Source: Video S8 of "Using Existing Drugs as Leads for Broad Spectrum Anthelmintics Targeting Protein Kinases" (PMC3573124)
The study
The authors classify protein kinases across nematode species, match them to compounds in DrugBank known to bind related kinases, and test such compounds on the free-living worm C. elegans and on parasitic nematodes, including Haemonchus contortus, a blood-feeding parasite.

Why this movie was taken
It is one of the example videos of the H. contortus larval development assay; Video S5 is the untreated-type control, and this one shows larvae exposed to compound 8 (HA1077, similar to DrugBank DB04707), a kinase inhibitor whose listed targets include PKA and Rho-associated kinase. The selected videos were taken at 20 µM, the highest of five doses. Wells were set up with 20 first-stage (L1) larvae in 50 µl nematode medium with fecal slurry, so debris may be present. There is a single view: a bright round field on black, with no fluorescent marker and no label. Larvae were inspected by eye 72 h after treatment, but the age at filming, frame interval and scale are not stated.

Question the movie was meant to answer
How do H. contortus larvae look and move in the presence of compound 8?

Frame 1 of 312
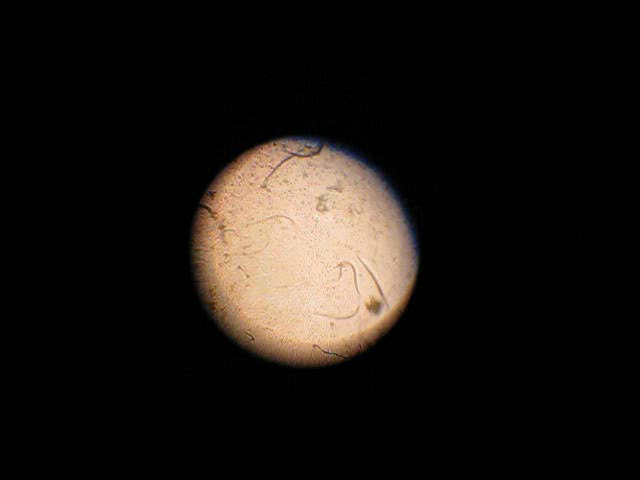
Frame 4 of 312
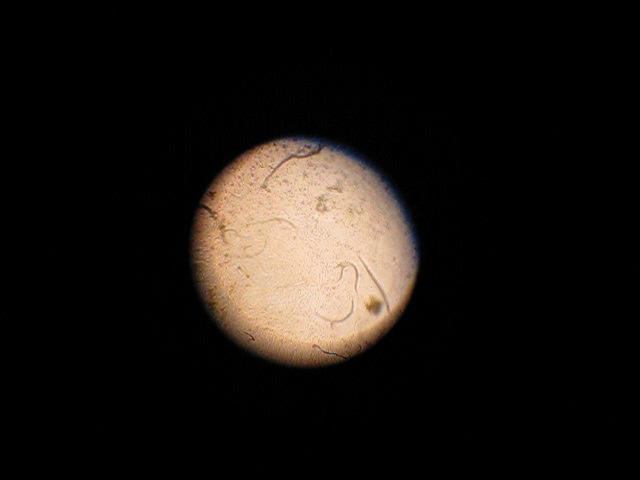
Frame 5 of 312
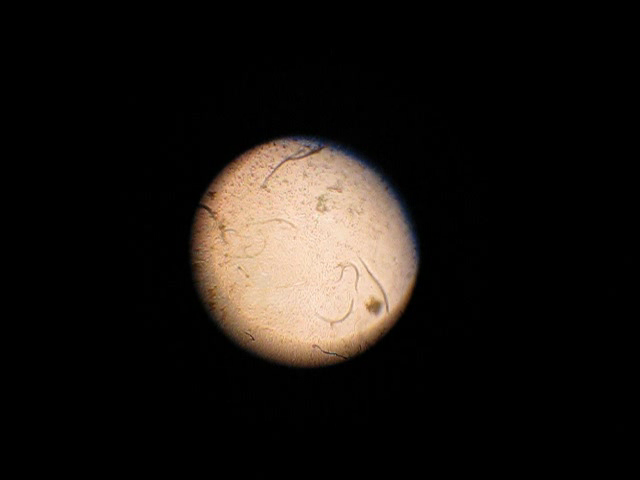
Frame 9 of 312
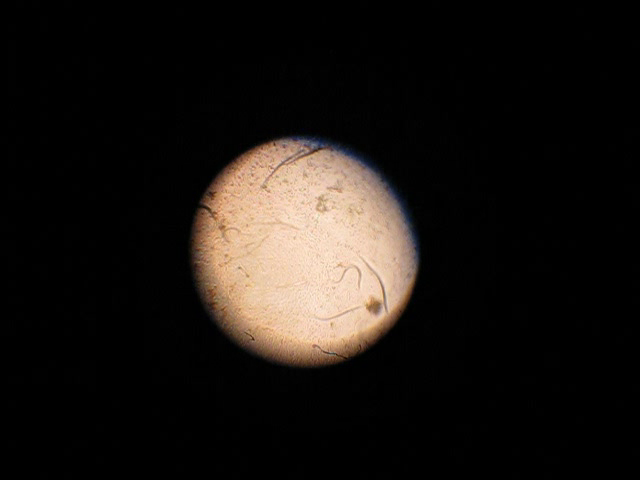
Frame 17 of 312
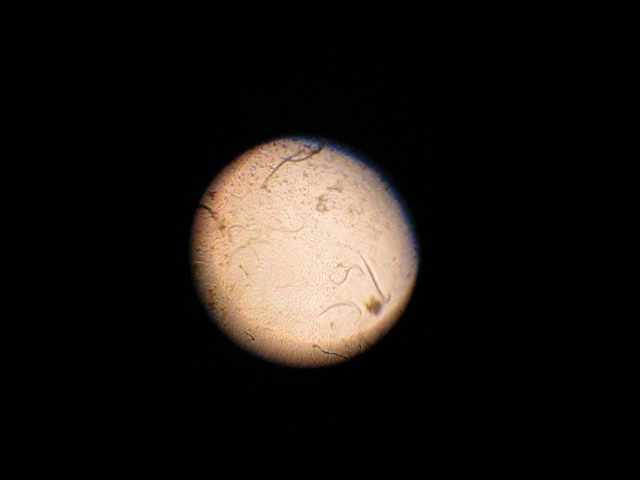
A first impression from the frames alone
Larvae under compound 8 may be more active than control larvae. Frames show repeated two-sided strokes in several larvae, with full cycles of about 15-32 frames. The summary's measurements gave roughly 30-70 frames between similar postures in the control, about 2.7-fold more frame-to-frame change here, and almost no movement in S6 and S7. If the frame rates match, the drug field looks activated rather than merely unparalysed. Established: in C. elegans, PKA modulates neuromuscular signalling and stabilises the active state (PMC3699835), so PKA inhibition alone would not simply predict more activity. Inference: an irritant response, an off-target effect, or chance differences in larval age, number or temperature could explain it.

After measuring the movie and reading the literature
Drug-clip worm larvae bend faster per frame
In the one clip of barber's-pole worm larvae said to be in 20 µM HA1077, the larvae change posture about two to three times faster per frame than in the one control clip, although the paper lists that dose as cutting motility by 90%; with one well each and unread frame rates, a drug effect cannot be claimed.

Two things are missing and limit everything below: the clips' frame rates could not be read, and there is one well per condition.

Barber's-pole worm larvae in the compound 8 clip (S8) swing quickly. One larva near a debris clump makes eleven two-sided strokes about 21 frames apart and its neighbour also beats from side to side. Control larvae (S5) are alive but coil and uncoil slowly. Half of the posture change takes 3-8 frames in six S8 regions. After removing fluid drift from the control, six of seven control regions are slower, at 10-25 frames, and one overlaps at 7. Tiles placed without regard to the worms agree: 5.5-6 against 10-19 frames across thresholds and offsets, with overlapping ranges. The compound 5 and 6 clips contain no moving tile.

Faster is not the same as more. Fewer tiles move in S8 than in the drift-corrected control, 10/42 and 13/41 against 19/43 and 21/42, and over 24 frames slightly less of the field changes. Clear rhythm was measured in only one of three traced S8 larvae, and rhythmic tiles are few in both clips. So the first reader's observation holds for speed per frame and not for the amount of the field in motion.

Could the clips run at different speeds? Keeping every second control frame would bring its timing to 7 frames, near S8's 6. A shared 12-frame compression pulse and similar brightness settling, 9.7 and 8.6 frames, argue for equal rates; blue/red settling, 9.5 against 25.6, argues against. This stays open.

A drug cause is untested and has evidence against it. The same compound's C. elegans clip is slower than its control, 5 against 2 frames. Lower PKA activity is reported to reduce active wakefulness in C. elegans.

The paper gives 20 µM as compound 8's H. contortus MIC90, the lowest dose with 90% less motility than DMSO wells, and says the videos were taken at 20 µM. Six moving regions in S8 do not look like that. The clip may be early, unrepresentative or mislabelled. Figure S4, which would show the curve, was not available; the figures I opened (1, 4, 5) do not show this assay.

Eight searches found no report of HA1077 stimulating nematode larvae. I give a real stimulant effect 8%. Timed, matched wells with vehicle, and bends per minute per larva, would settle it.

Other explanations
1. S8 recorded or encoded at about half the frame rate of S5 (about 20%). For: keeping every second S5 frame brings its half-lag to 7 frames, close to S8's 6, and every third to 5, so a twofold difference would be enough; blue/red camera settling takes 9.5 frames in S8 and 25.6 in S5. Against: both clips have a 12-frame compression pulse that later frame dropping should disturb, and brightness settles in 9.7 vs 8.6 frames, green/red in 19.9 vs 22.5. These camera loops may be frame-driven, so neither side is decisive.
2. Swapped or mislabelled clip, lower dose, or filming before the effect (about 12%). A swap of S5 and S8 fits the paper's direction but neither clip shows a 90% loss. No direct evidence.
3. Real stimulation by HA1077 (about 8%). For: most regions faster. Against: reported MIC90, slower C. elegans in S4, smaller moving area, and reduced PKA activity gives less active wakefulness in C. elegans.
4. Pixel artefact (about 3%). Drift did lengthen the uncorrected control tile lags, but correction does not remove the difference.

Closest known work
PMC3573124 (source; opened in passages, table and figures): same clip, drug and dose; reports loss of motility, the opposite direction.
PMC3699835 (opened in passages): C. elegans PKA signalling stabilises active wakefulness; a related pathway, but genetics in another species, and it predicts less activity on inhibition.
PMC5499055 (opening only): kinase inhibitors that inhibit H. contortus xL3/L4 motility or development; other compounds and stages.
PMC6829618 (opening only): fasudil in Schistosoma-infected mice; about host fibrosis.
Left as new: only the mismatch between this clip and the listed MIC90, plus the faster bending per frame. Eight searches found no report of HA1077 stimulating nematode larvae; they cover titles and abstracts only.

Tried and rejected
Raw frame difference: noise dominates. A single 2.7-fold figure: the ratio falls from about 3.6 at lag 1 to 0.9 at lag 24 after drift correction. My earlier statement that drift makes the contrast conservative: true for pixel change only; drift lengthened the uncorrected control tile half-lags (about 23 to 13 frames at the middle threshold). My earlier 'no overlap': lost for one of seven control regions after correction. Body length as a stage test: medians overlap (38-59 vs 34-62 px) and contours break. Camera settling as a clock: channels disagree. Automatic rhythm for W1 and W4: not clear.

